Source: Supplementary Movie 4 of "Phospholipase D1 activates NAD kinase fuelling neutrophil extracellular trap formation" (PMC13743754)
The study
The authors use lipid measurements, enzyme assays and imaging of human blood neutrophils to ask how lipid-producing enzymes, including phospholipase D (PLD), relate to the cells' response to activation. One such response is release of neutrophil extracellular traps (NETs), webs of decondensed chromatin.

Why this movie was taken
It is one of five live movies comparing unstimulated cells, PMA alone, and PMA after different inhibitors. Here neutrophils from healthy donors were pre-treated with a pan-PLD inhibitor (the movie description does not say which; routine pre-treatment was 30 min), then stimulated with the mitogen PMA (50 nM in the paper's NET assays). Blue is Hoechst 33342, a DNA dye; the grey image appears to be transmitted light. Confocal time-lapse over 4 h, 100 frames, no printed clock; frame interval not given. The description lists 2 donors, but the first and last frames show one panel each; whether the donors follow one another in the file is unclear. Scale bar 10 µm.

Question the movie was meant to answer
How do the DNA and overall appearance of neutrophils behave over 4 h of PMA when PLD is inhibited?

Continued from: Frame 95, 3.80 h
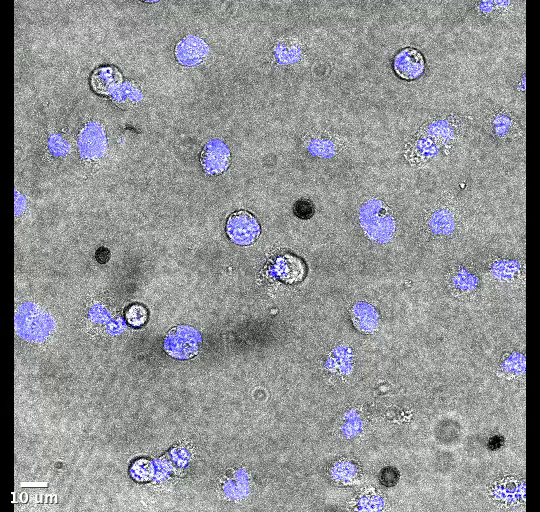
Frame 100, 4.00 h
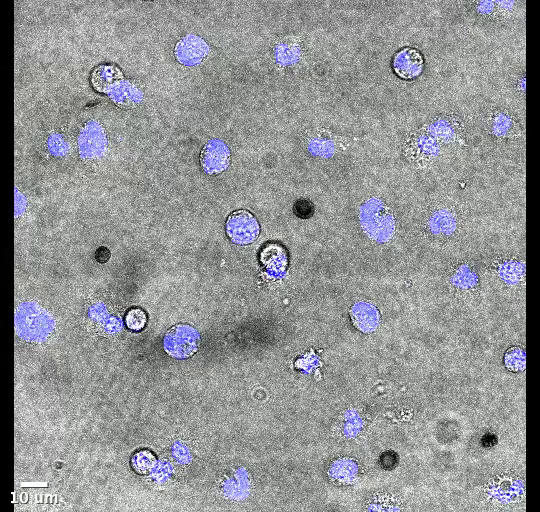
The neutrophils end the 4 h split between two states: about eight stationary cells with swollen but contained chromatin, and a larger number whose nuclei stay compact or lobed, only a few of them still moving. Most enlarged Hoechst profiles hardly change over this interval; the merged one below left of centre stays about 13 µm wide inside a sharp border, while the oval right of centre still grows a little. No swollen cell proceeds to release in these 12 minutes.

Right of centre, a crawling neutrophil gathers its nucleus, moves about 12 µm, then blebs from 3.96 h, probably from cortical contraction; an earlier blebbing cell recovered, but this one's fate is unseen. In the centre, a granular neighbour swings the swollen oval cell around itself. The Hoechst there lies largely with that neighbour, so the oval cell's broad disc has not clearly returned.

Across this movie, two cells lysed and no NET strands appeared. In the PMA-alone movie nearly every spread cell ends as a swollen disc, most still contained. The contrast therefore lies in how many nuclei swell and when, fitting PLD upstream of or during chromatin swelling better than only at final rupture. One field each, with unmatched donors and no inhibitor-alone control, leaves this a suggestion.

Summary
PMA activates protein kinase C directly. From other work, the resulting NADPH oxidase and granule protease activity loosens chromatin until the nucleus and plasma membrane fail. With PLD inhibited, many neutrophils first crawled, rounded and re-spread while their lobed nuclei folded and reopened. Early nuclear smoothing repeatedly reversed, so it was not decondensation. Crawling then waned: steps above 4 µm per 2.4 minutes fell from about 29% in the first 10 minutes to 1% at the end. One rounded cell ruptured between 1.98 and 2.02 h with a compact nucleus, leaving granular debris and a faint Hoechst haze. Another collapsed by 2.63 h without a clear DNA cloud. From about 2.1 h, stationary cells one after another lost their lobes as chromatin expanded into smooth masses, several 11 to 15 µm wide and the largest about 18 µm long. Loss of internal constraint on the chromatin probably drives this, with some contribution from flattening. About eight such nuclei persisted at 4.00 h among some 34 cells, their DNA contained.

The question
Under PMA plus PLD inhibition, neutrophil DNA goes from mobile lobes (0.00 to 1.21 h) to expanded, smooth but contained chromatin in a minority (2.34 to 4.00 h), while most keep compact or lobed nuclei. Two cells lysed; only the first left a possible DNA haze (2.06 h), and no strands appeared. The study's PMA-alone movie differs early: its cells are spread but hardly crawl, about half show swollen nuclei by 2 h, and nearly all spread cells do by 4 h, mostly still as contained discs, with a clear Hoechst cloud around one cell from about 3 h. Inhibition thus goes with fewer and later swollen nuclei and with more crawling, rather than with a selective block of the last rupture step. Chromatin loosening can still occur, so it does not strictly require whatever PLD activity was blocked. The comparison rests on one field each, with donors and inhibitor efficacy unknown and no inhibitor-alone movie, and Hoechst could miss dilute DNA.

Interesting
1. Swelling was staggered: onset ranged from about 2.1 h (upper-right vacuolated cell) to 3.6 h (bean-shaped nucleus), yet once begun most of the expansion took roughly 20 to 50 minutes. PLD inhibition may delay commitment more than it slows expansion, or cells may be unequally inhibited. The spread of onsets is clear; the cause is a guess. Test with inhibitor dose series, added phosphatidic acid, oxidase readouts and longer imaging.

2. Neutrophils repeatedly attached to round, sharply outlined cells, dragging some (1.37 to 2.34 h). One towed cell lysed by 2.63 h; another was still intact at 4.00 h. This could be recognition of dying cells, integrin adhesion, or sticking by chance. I am confident about the towing, not the identities. Test with annexin V, lineage markers and integrin blockade.

3. The first cell to lyse had held a large clearing from early on, and leakage from a vacuole could have helped kill it. However, the upper-right neutrophil kept vacuoles throughout and survived to 4.00 h with an expanded nucleus, so my confidence is low. Test by scoring vacuoles against lysis time, with lysosomal dyes.

